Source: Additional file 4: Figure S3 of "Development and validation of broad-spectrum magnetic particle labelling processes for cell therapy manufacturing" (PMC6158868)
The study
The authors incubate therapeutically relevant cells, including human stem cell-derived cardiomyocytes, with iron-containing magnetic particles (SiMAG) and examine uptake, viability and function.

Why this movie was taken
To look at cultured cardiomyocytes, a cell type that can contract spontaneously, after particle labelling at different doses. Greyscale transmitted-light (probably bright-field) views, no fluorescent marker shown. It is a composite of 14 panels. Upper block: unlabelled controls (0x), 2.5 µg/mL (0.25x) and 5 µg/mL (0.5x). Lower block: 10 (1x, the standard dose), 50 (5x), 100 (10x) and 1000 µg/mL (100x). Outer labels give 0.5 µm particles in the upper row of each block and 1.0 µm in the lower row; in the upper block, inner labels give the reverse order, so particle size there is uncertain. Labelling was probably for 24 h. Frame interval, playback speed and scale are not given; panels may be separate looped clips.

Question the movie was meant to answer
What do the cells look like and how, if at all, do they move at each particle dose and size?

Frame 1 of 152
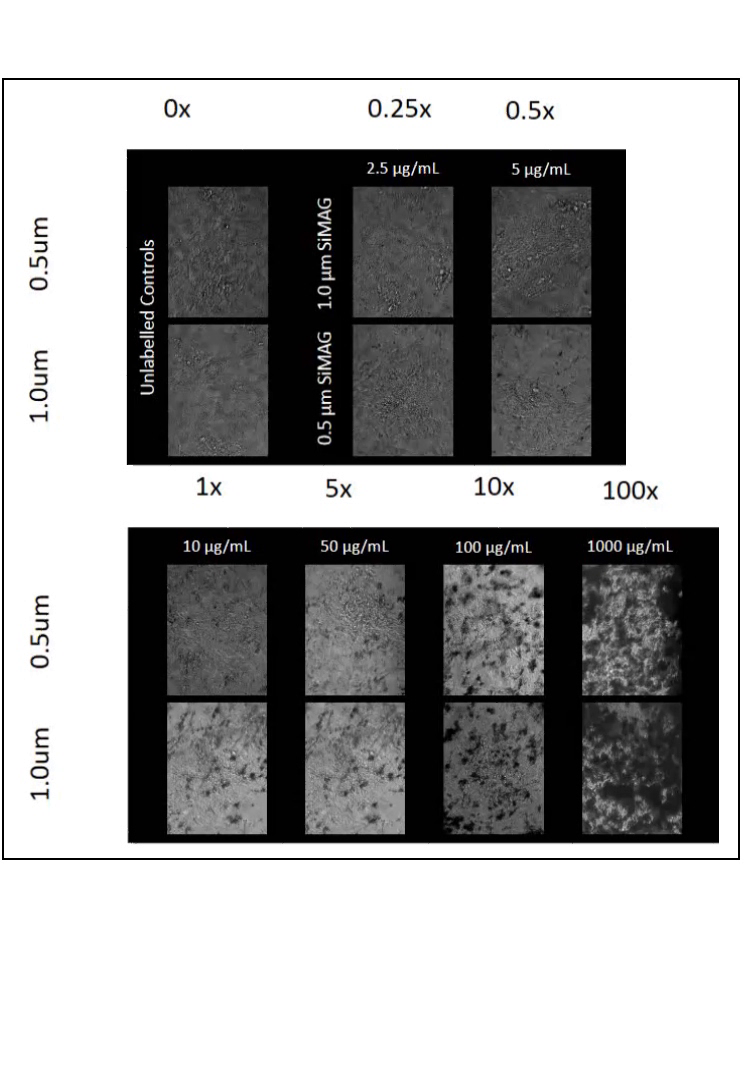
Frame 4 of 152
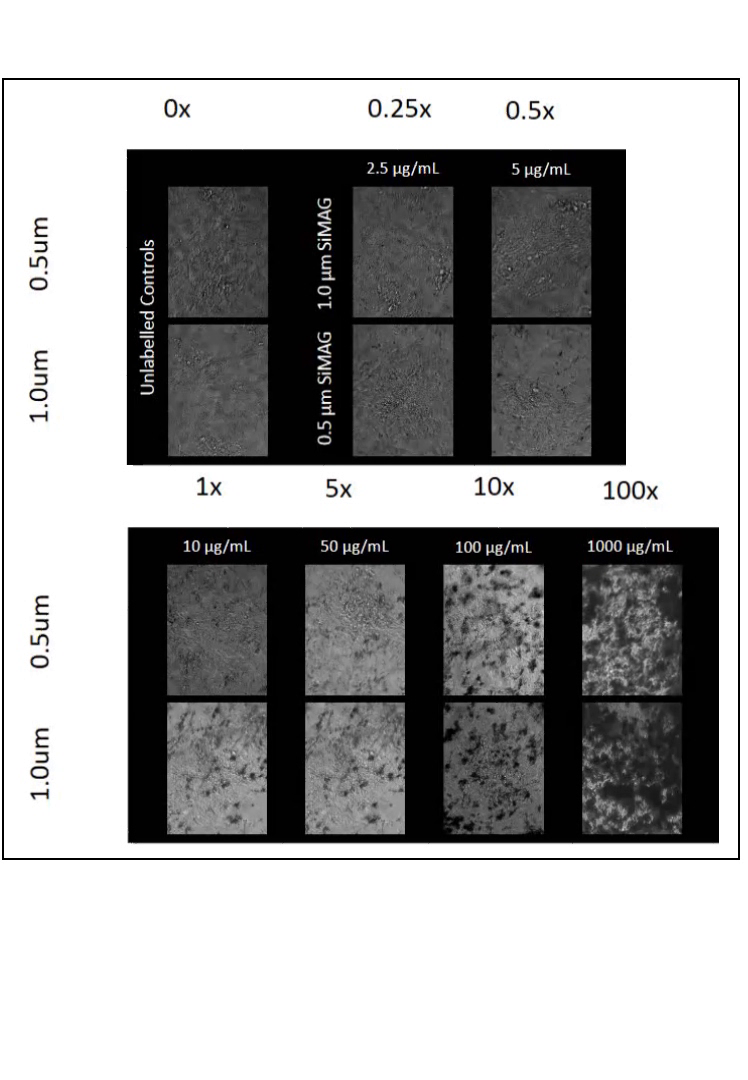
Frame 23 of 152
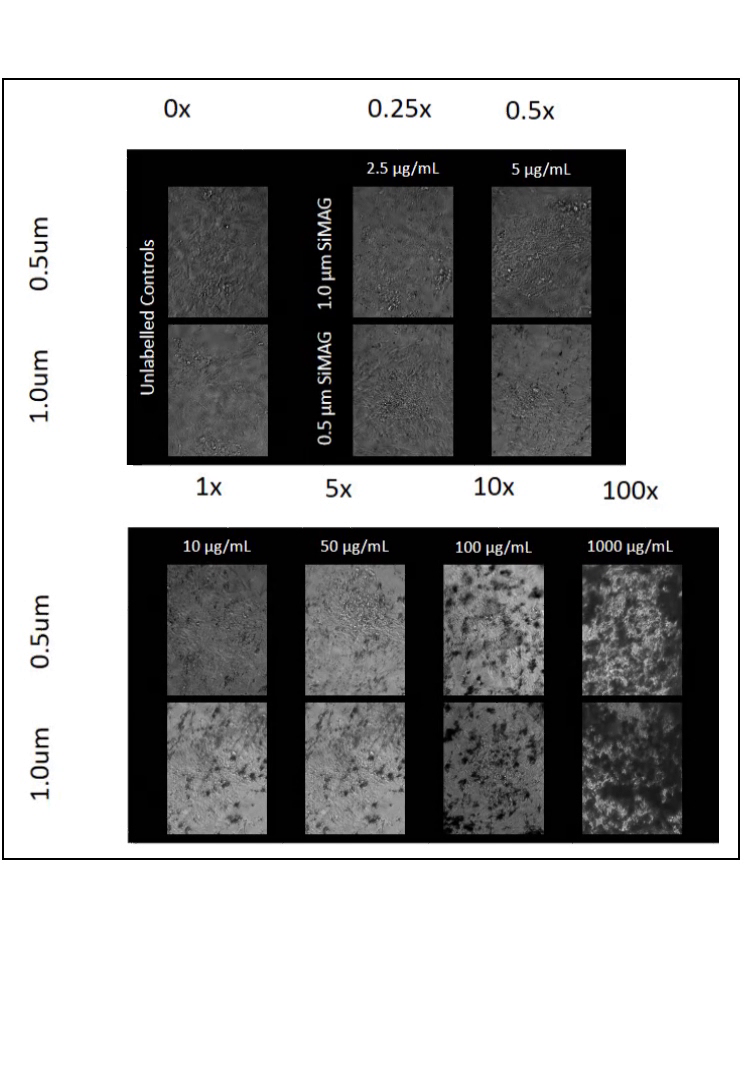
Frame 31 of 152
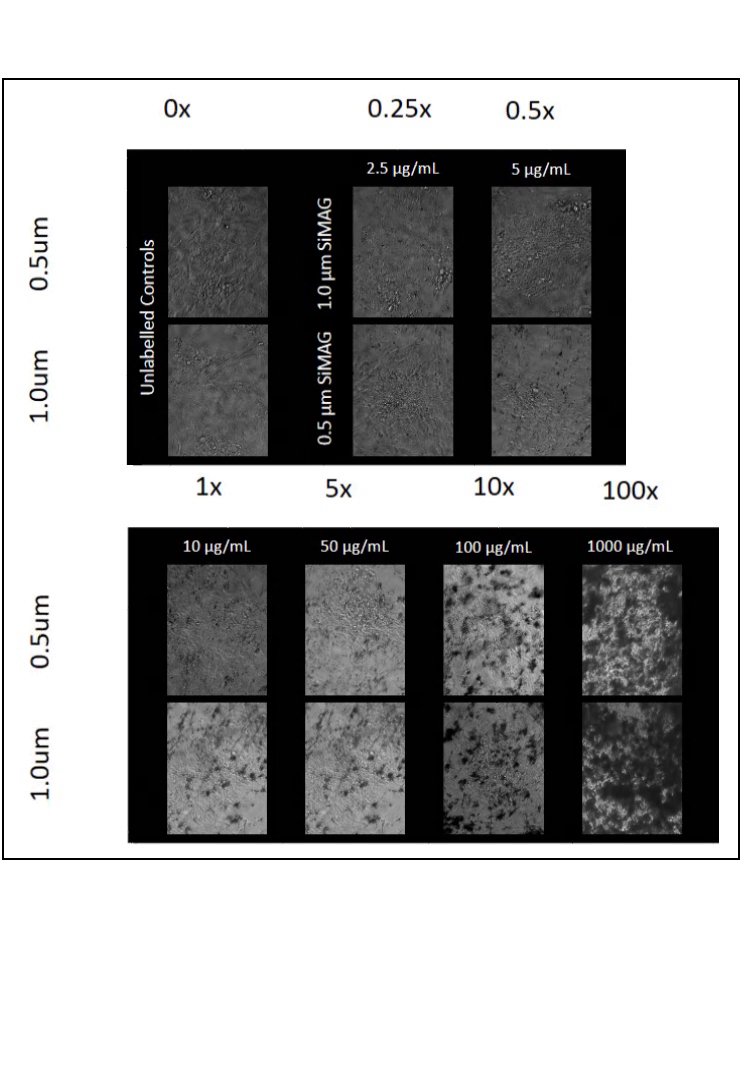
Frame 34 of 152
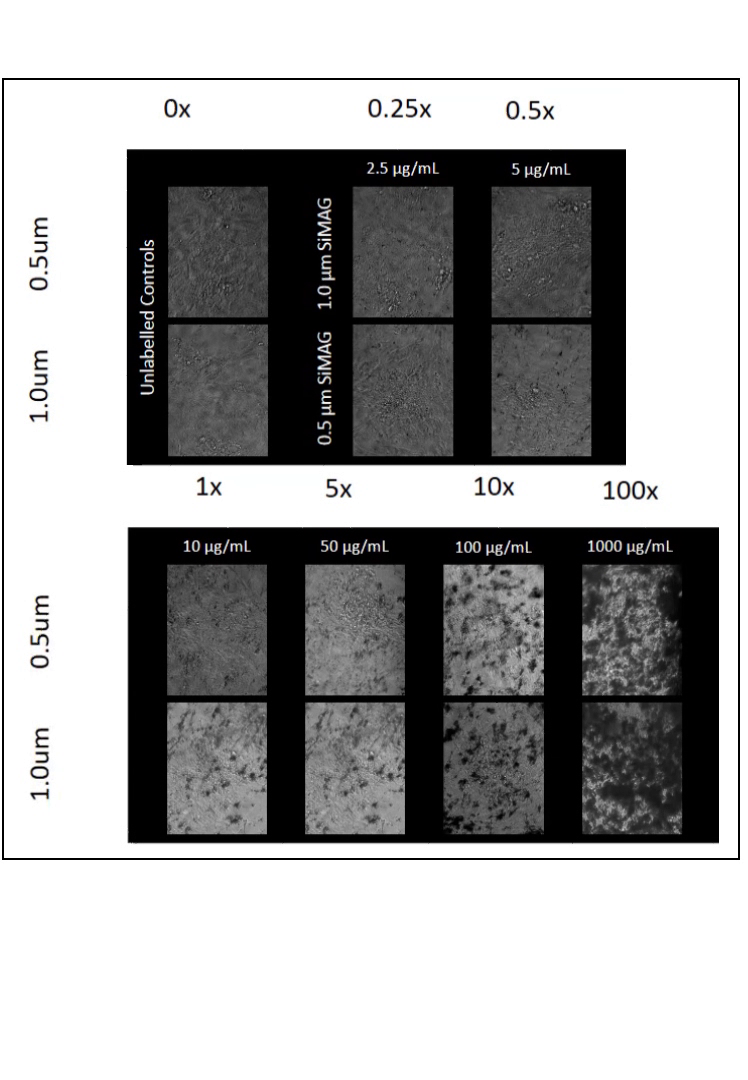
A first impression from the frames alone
The standard-dose 1.0 µm culture may not be shown at all: one sheet appears under two dose labels. Both panels show the same clumps, ridges and cell texture, and the cardiomyocytes shorten along the same path about three to four frames apart (notes 2 and 10). Background brightness and clump load match the 0.5 µm panel at 50 µg/mL better than the darker, sparsely speckled 0.5 µm panel at 10 µg/mL. I therefore infer that the shared clip is more likely the 50 µg/mL culture. If so, the movie holds no evidence on beating at 1x with 1.0 µm particles, the dose that matters most for the process.

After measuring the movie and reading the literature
One beating culture field carries two dose labels
In a video comparing beating heart cells at different particle doses, the 10 and 50 µg/mL panels for the larger particles show the same piece of culture, about four frames apart in the beat, so at least one of those two doses is not actually shown.

What cannot be settled comes first: the pixels do not tell which dose the shared clip belongs to, and nothing here speaks to how or why it was used twice.

What is seen is firm. For the 1.0 µm particles, the panels labelled 10 and 50 µg/mL show one culture field. Of 91 panel pairs in the movie this is the only one that matches, at r=0.997 without any shift; the other 90 reach at most 0.12. Clumps, ridge and cell texture coincide by eye. The 50 µg/mL panel leads by about four frames in 5 of 5 loops. So at least one of two labelled doses is not shown.

Whether it is also the same recorded heartbeat is likely but not proven, about 75%. Contraction levels in successive camera frames agree within about 0.05 of the peak in 3 of 5 loops; the other two have blended frames. Truly different beats of one field, measured in the after-storage movie, differ by about 0.11 or more. Three measurements go the other way or do not help. Contraction maps agree at 0.93 between panels, but different beats reach 0.92 in the after-storage movie. Between-panel agreement is below loop-to-loop agreement in every beat phase. The waveform residual is no smaller than for different beats. Compression and frame blending could explain this; that is untested.

The claim that the standard dose is the missing one is not established. Brightness does not follow dose, and the shared clip's clump load (0.119) is far from the 0.5 µm 50 µg/mL panel (0.034), which itself is below the 10 µg/mL panel (0.053). Interpolation by hand gives about 17 or 44 µg/mL depending on the axis.

The damage to the paper's message is small. The 1.0 µm 100 and 1000 µg/mL panels are distinct fields and show motion, though faint at 1000. Viability with 1000 nm particles is plotted for both doses. A 1000 nm culture beats after storage, dose not stated.

The same test found a second reuse, 1 of 42 cross-movie pairs: the upper unlabelled control here is the Unlabelled field of the after-storage movie. The caption describes that movie as cells after refrigerated storage, so either an unstored control was shown as reference, or one field stands for two treatments. The pixels cannot decide.

The paper mentions neither reuse, and I found no correction. The kind of event is known as simple duplication, usually honest error. Original files for both doses would decide.

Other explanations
1. Two recordings, or two beats of one recording, of the same dish (~24%). For: panel-to-panel agreement below loop-to-loop agreement in all 5 beat phases; contraction maps of different beats also reach 0.92. Against: close held-frame levels in 3 of 5 loops. One dose would still be missing.
2. Different dishes that look alike (<1%). Against: r=0.997 at zero shift vs at most 0.12 in 90 other pairs.
3. Decoder copying between panels (<1%). Against: the stable time shift in 5 of 5 loops and no copying among 90 other pairs.
4. Shared field is the 10 µg/mL dish, so 50 is missing (~40%). For: log-axis interpolation, about 17 µg/mL. Against: more clumped than the 0.5 µm 10 panel (0.119 vs 0.053).
5. Shared field is the 50 µg/mL dish, so 10 is missing (~55%). For: linear-axis interpolation, about 44; the 1000 nm panel of Additional file 5 is sparse (0.018, dose not stated). Against: that metric does not transfer between movies, since one unlabelled field scores 0.022 in one and 0.004 in the other.

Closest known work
PMC4941872 (opened) is the nearest: it defines 'simple duplication', identical panels standing for different conditions, calls it most likely honest error, and counts it in 230 of 782 problematic papers. Same: the kind of event. Differs: described there for figure panels; here it is a movie, with a time shift. What is left as new is only this instance. PMC6158868 (source, opened): same movie, does not report it; my correction search returned only the paper itself among relevant hits, and covers only the openly licensed part of PubMed Central. PMC5573958 (not opened, abstract opening only): silica-coated particle labelling of MSC.

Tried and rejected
My first argument that contraction-map similarity (r=0.93) proves one beat: rejected, because different beats in Additional file 5 give 0.92. Panel match 'at the compression floor': rejected, it is slightly but consistently below it. Brightness as a guide to dose: not ordered with dose. Two clump metrics: separate 100 and 1000 µg/mL but do not rank 0.5 µm 10 vs 50. Further duplicates within the movie: 0 of 90 other pairs. The 1.0 µm clip in Additional file 5: not found; positive control r=0.995. Beat rate per panel: unusable, each panel is one looped beat.

